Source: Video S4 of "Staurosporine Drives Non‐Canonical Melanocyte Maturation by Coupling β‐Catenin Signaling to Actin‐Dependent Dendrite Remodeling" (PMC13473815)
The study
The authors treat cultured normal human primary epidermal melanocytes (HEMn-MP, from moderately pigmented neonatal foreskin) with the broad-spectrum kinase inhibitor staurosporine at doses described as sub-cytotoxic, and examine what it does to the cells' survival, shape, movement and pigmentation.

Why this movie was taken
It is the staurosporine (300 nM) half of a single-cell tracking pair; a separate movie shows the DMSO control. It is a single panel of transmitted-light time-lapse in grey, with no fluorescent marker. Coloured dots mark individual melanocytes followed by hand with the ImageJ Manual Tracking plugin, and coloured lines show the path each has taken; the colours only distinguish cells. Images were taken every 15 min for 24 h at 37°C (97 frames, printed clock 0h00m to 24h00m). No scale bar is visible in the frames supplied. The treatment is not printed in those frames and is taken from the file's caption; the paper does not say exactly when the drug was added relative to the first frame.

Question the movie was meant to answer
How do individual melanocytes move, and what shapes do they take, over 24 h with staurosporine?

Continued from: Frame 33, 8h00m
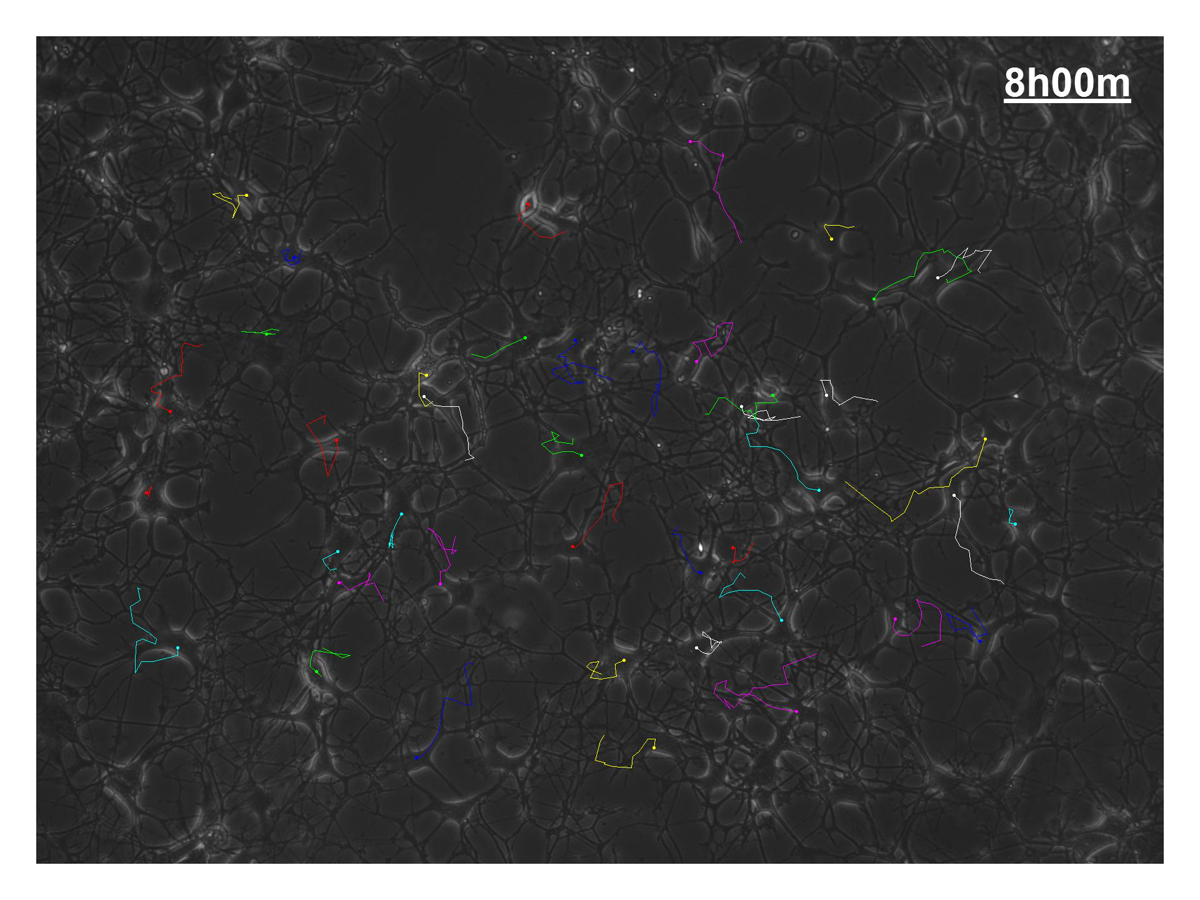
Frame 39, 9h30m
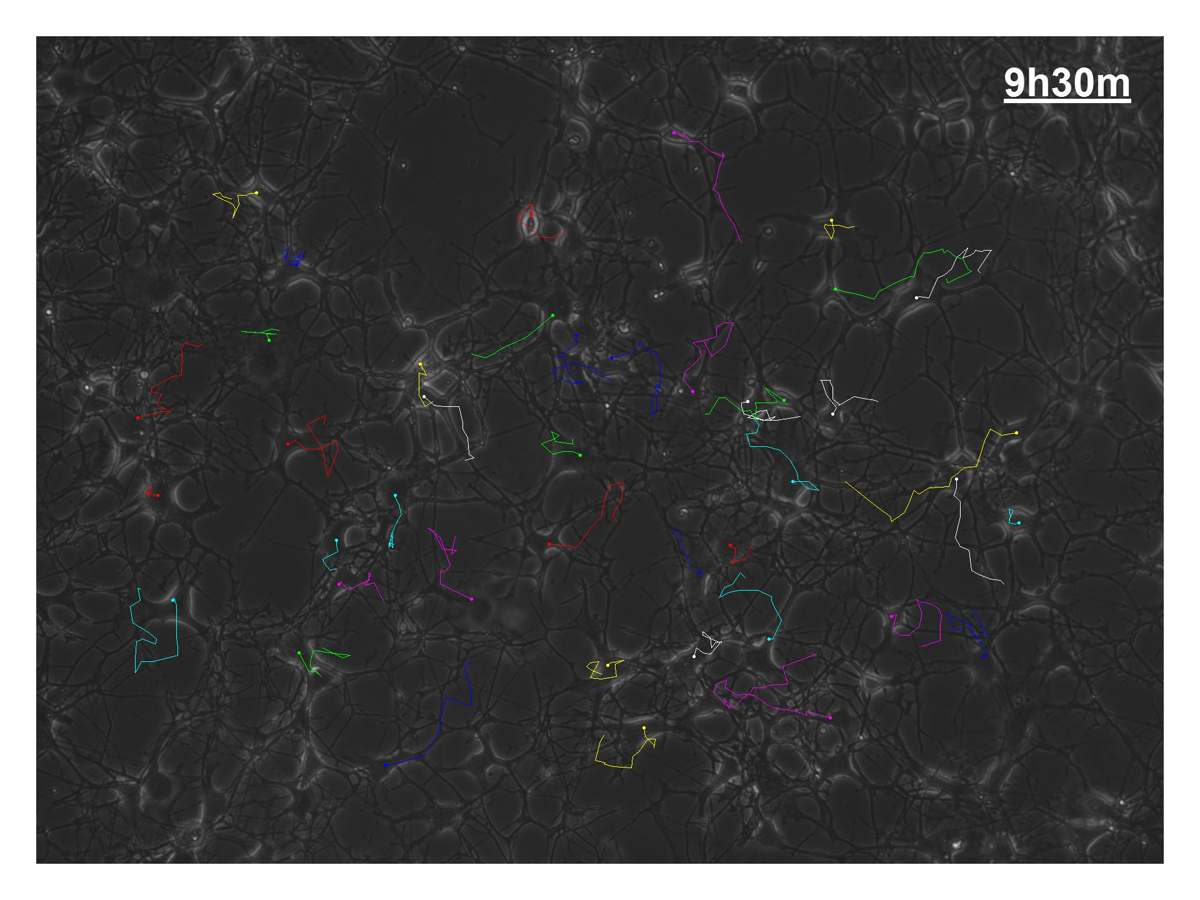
The melanocytes keep cycling between compact and drawn-out forms, and cells beside the compact one at the upper clearing now gather too. The marked cell remains a single bright-ringed body throughout, while the flatter material next to it draws up by about 8h30m into two smaller, concave-sided bodies; the lower of these dims and becomes less compact by 9h30m. They are probably neighbours whose arms meet there. Division of the marked cell is unlikely, because the new bodies form from spread cytoplasm beside it and no cleavage furrow is visible.

Right of centre, another marked body already lies within a ring-like halo at 8h00m. The ring is brightest at about 8h30m to 9h00m, then the body flattens by 9h30m without detaching, so rounding for about an hour is also reversible.

Of the two cells sharing a track, the leader slows after 8h30m near a branch point with another cell's arms, while the follower advances until about 9h00m. Unequal timing fits local anchoring better than a shared pull. Elsewhere some bodies continue outward and one reverses. Widespread blebbing or detachment is still not evident.

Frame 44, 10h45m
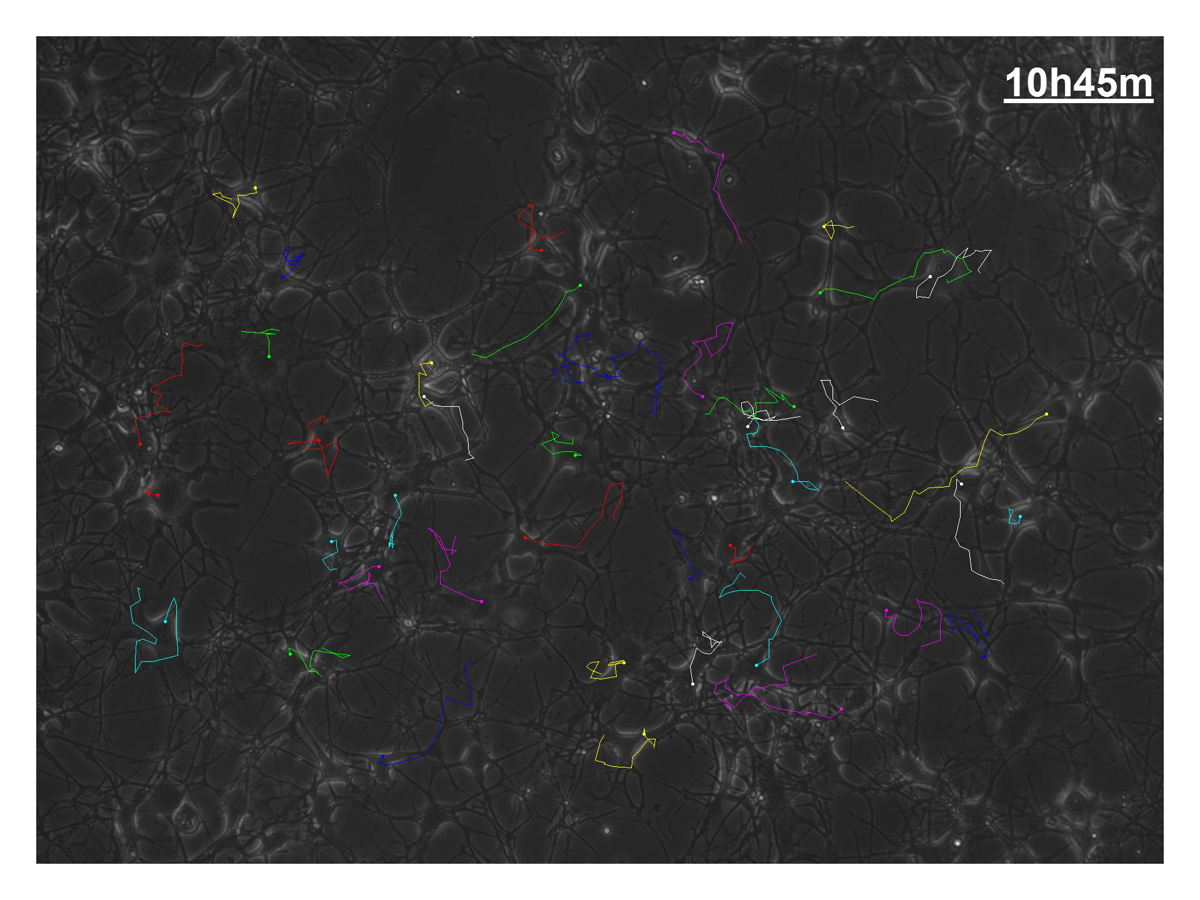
The melanocytes keep relocating their bodies within a persistent branched network, and the long-compacted cell at the upper clearing finally relaxes. Its body is still ringed by a bright halo at 9h45m but loses it by 10h00m, after about 3.5 hours of compaction, and its marker later shifts along the clearing's edge. Losing the halo within one 15-minute interval suggests that tension was released, or adhesion regained, rather than gradual growth. Prolonged compaction was therefore not a commitment to detachment in this cell.

Of the pair sharing a track, the leader creeps on, while the follower stalls, thins and turns back by 10h45m. That weakens the idea of sustained attraction between them and favours bodies moving either way along anchored arms. The right-hand cell still advances outward in small steps, and the body beside the left-hand clearing reverses again, so the absence of a shared direction persists. A few refractile bodies come and go, perhaps as debris, but widespread blebbing is not evident.

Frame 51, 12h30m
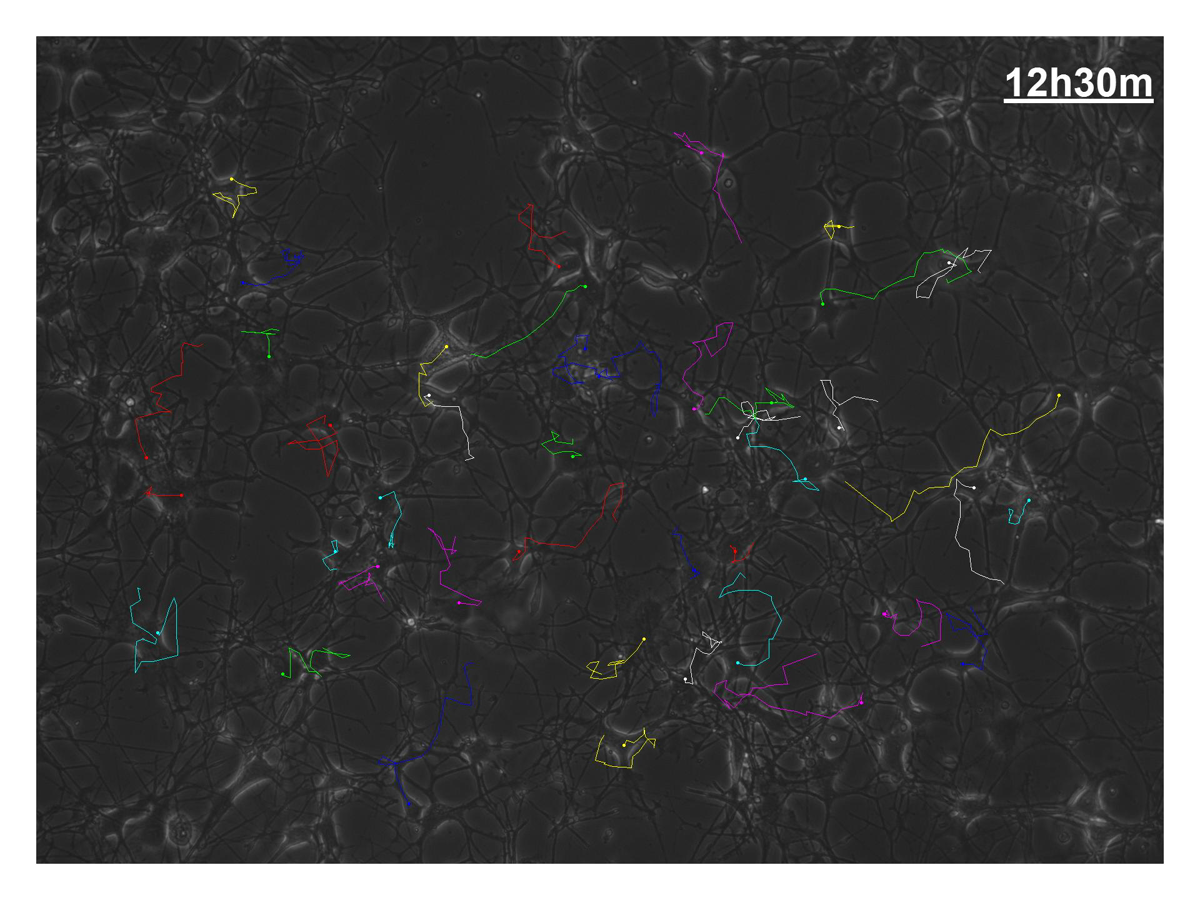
The melanocytes remain in the branched, low-displacement state, and branch points now look like the places where bodies pause, gather or change direction. The central-lower cell's body reaches a hub of radiating arms and by 11h30m draws into a bright, concave-sided star, which persists to 12h30m. In the lower field, a body that had followed one arm turns into a side branch by 12h30m and takes on bright flanks. The next route is probably set by whichever arm pulls or anchors best.

Timing remains individual. One lower-centre body steps by 11h15m and then stops, whereas one at upper left leaves the patch it had circled for hours and slides outward in small, regular steps through the whole interval. A body near the top reverses along the same short arm, and the former follower keeps moving back while its leader barely moves, further weakening any sustained attraction. A few refractile bodies persist, but widespread detachment or blebbing is not evident.

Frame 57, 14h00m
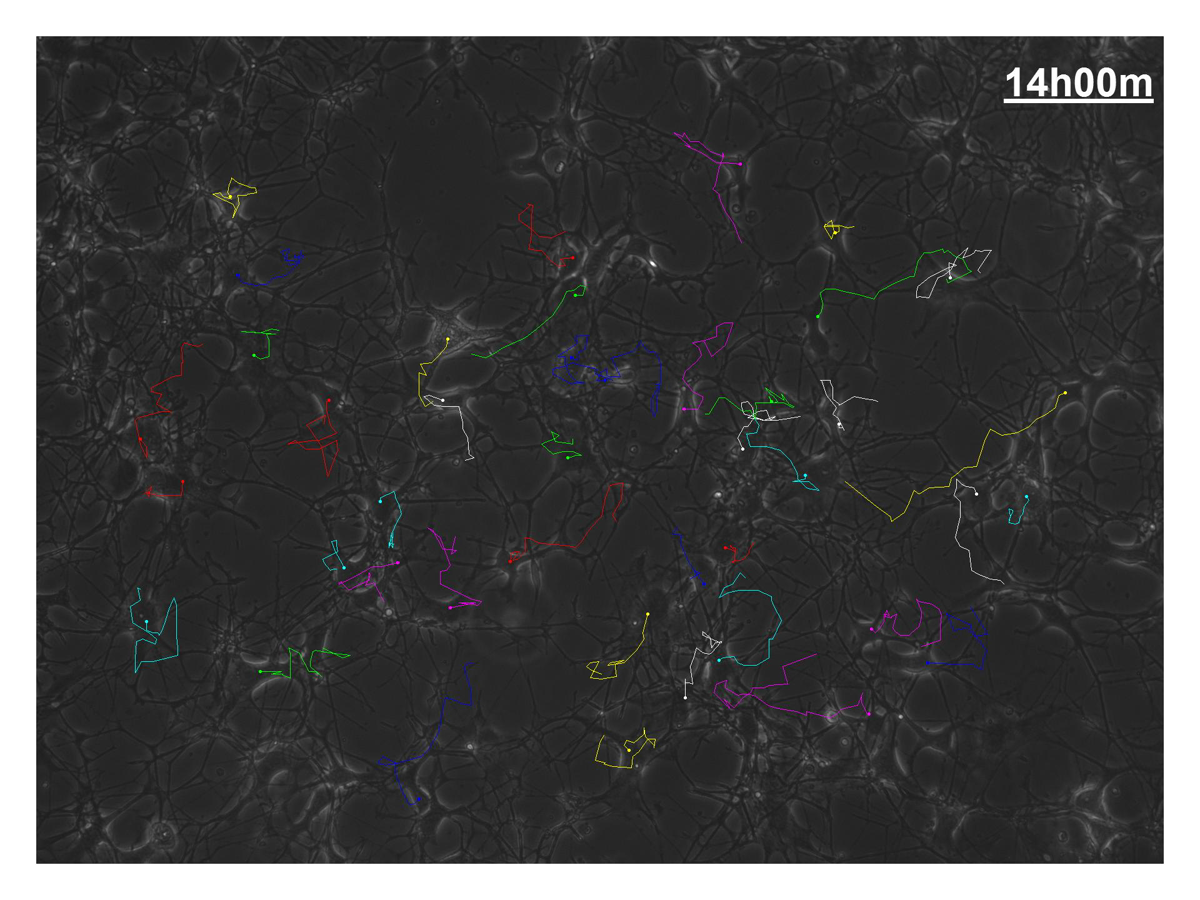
The melanocytes are mostly holding position, and their bodies make short steps through a branched network that persists. The right-hand cell that had advanced for hours now creeps only slightly, probably because its arms are balanced or well anchored. The body that had slid outward at upper left also pauses near its new site. One exception lies in the lower-right field, where a body begins to slide steadily along a straight arm, flanked by bright edges.

Compaction and spreading still vary from cell to cell. The central-lower star loses part of its halo as its body shifts to one side, and the lower-field body that entered a side branch stalls and thins, so gathering at a branch point again appears temporary.

Behind another marked body in the lower-right field, a small ring-like profile appears by 12h45m and remains to 14h00m. It could be a rounded neighbour, a vacuole or overlying debris, and one such profile does not establish apoptosis. A bright refractile spot beside the upper clearing appears only at 14h00m, so its fate is unresolved. Widespread detachment or blebbing is still not evident.

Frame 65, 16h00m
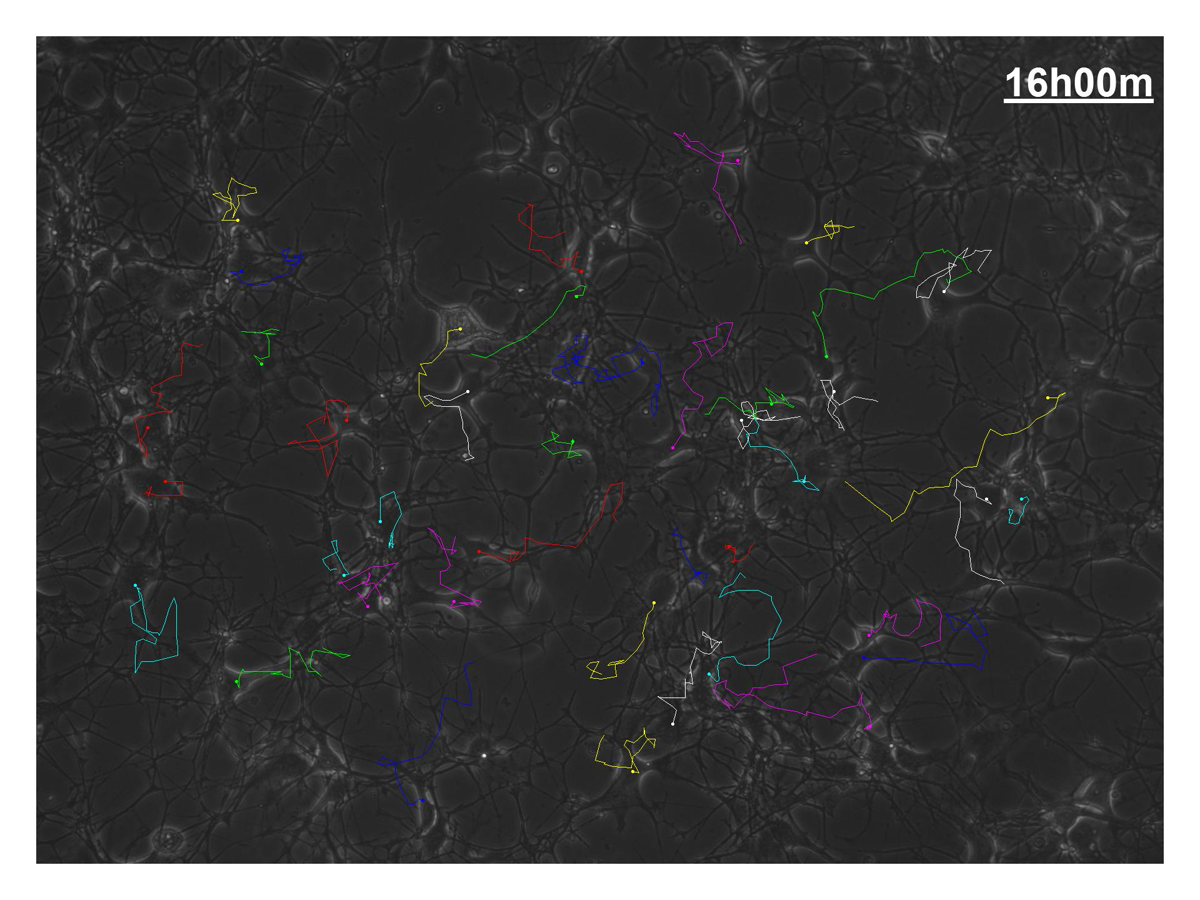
The melanocytes still shift their bodies along a persistent branched network, and more of those directed runs now end or reverse. The right-hand cell that had advanced for hours starts stepping back by 14h45m and retreats further by 16h00m, so its long run did not reflect lasting polarity. In the lower-right field, the body sliding along a straight arm covers most of its ground in two main steps by 15h00m, then slows. Two marked bodies near the right-hand clearing approach each other; arms could guide both, and attraction is not required.

The central-lower star's marked body leaves its hub along one arm, and much of the halo fades, supporting temporary pooling. Beside the upper clearing, by contrast, a marked cell keeps the broad, concave-sided star form it already had at 14h00m. Its marker leads back to the granular cell noted at the start, and its cytoplasm is still visibly granular. It stays attached while its body settles into the junction of its arms, so inward tension probably persists.

The earlier ring and refractile spot are no longer clear at their sites, leaving their identities unresolved. A few new rounded profiles appear near the top, but widespread blebbing or detachment is not evident.

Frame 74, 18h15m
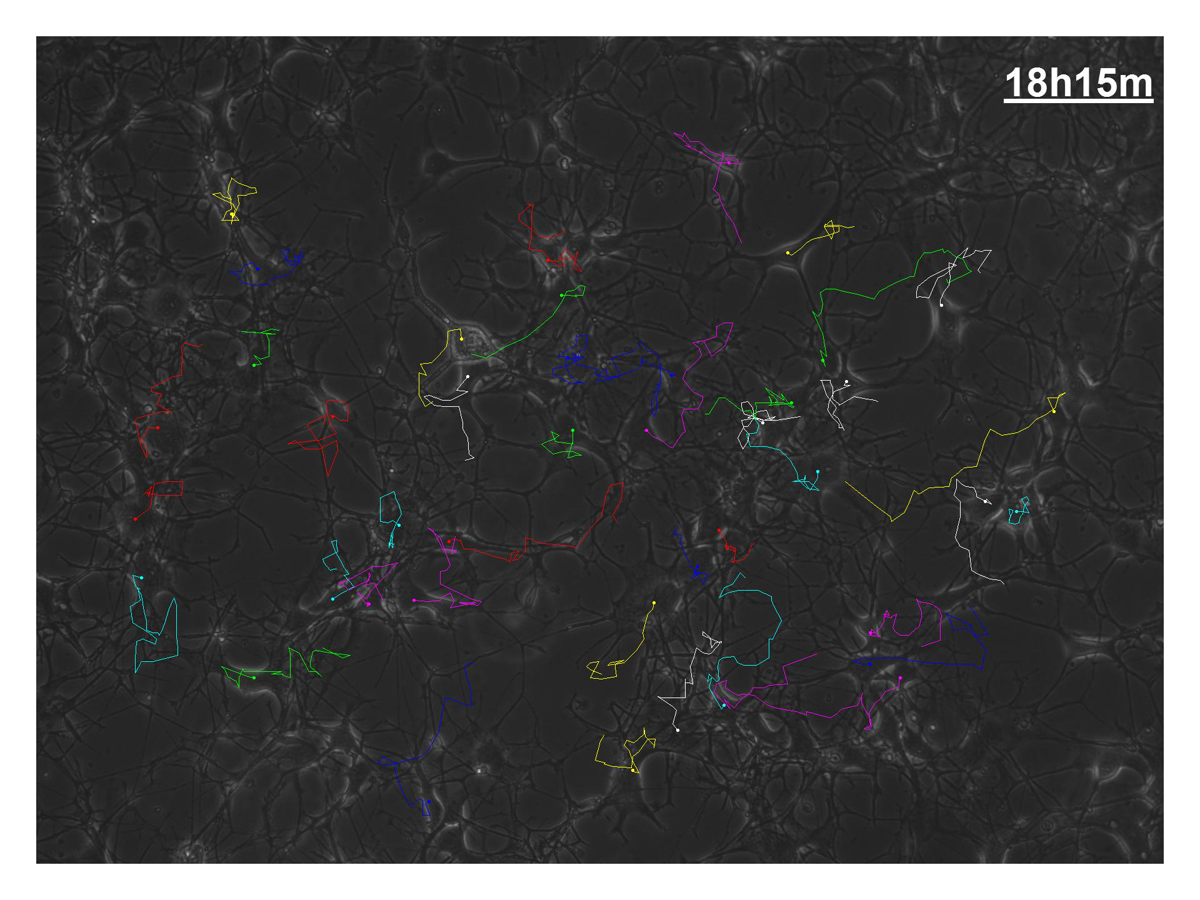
The melanocytes remain in the same branched, low-displacement state, with bodies stepping along or between existing arms. In the lower-right field, a body that had followed one long arm turns up a different one, makes most of its move by 17h30m and then stops, while the neighbour that had slid along a straight line only edges back. The right-hand cell does not keep retreating: it shifts slightly to one side by 17h30m and holds there. The two bodies that were converging near the right-hand clearing now barely close the gap, further weakening attraction as an explanation.

Gathering and spreading also continue. Beside the upper clearing, the granular star remains attached about five hours after it first took that form, although its outline narrows by 18h15m. At the right-hand hub, bright-edged arms form a clearer radial array around a marked body by 17h30m, probably because residual inward tension acts on anchored arms; overlapping neighbours could contribute. Some refractile or rounded profiles from 16h00m are no longer clear at their sites, and widespread blebbing or detachment is not evident.

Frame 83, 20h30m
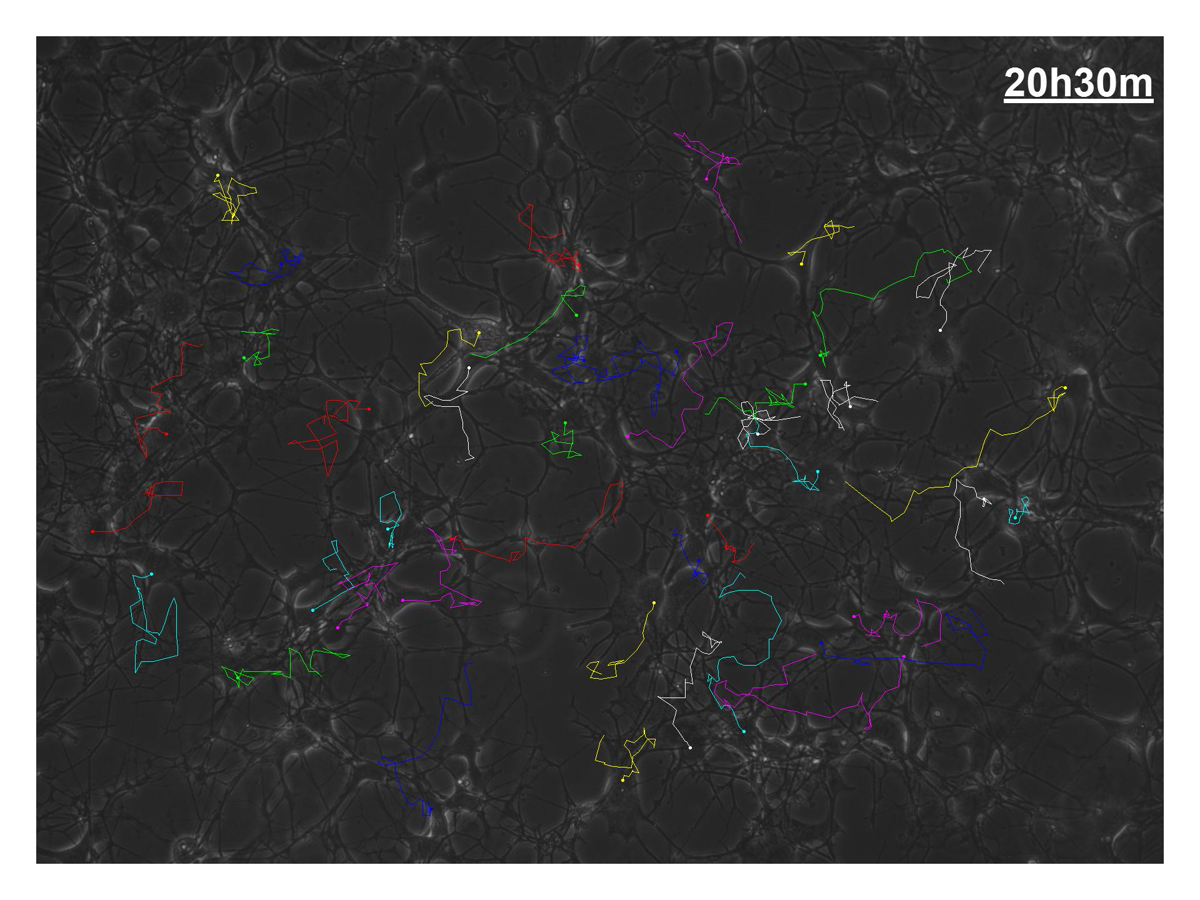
The melanocytes stay in the branched, low-displacement state, and two compact forms now relax while their arms remain. At the right-hand hub, the bright-edged radial array holds until about 19h00m and dims by 19h30m, yet its marked body barely moves. Left of centre, a marked star loses most of its halo by 20h30m as its body shifts to one side. Inward tension probably eases or cytoplasm flows back into the arms, though thinning at the hub may also involve overlapping neighbours. The granular cell left of the upper clearing stays attached, and its body shifts slightly along its length.

The right-hand cell edges back to about its furthest earlier point, so its retreat was part of an oscillation along anchored arms. In the lower right, one body steps on by 19h30m and then nearly stops, whereas a neighbour makes its main move only after 20h00m. Small refractile granules look more numerous in the crowded lower field; they could be vesicles, shed fragments or debris. Widespread rounding or detachment is not evident.

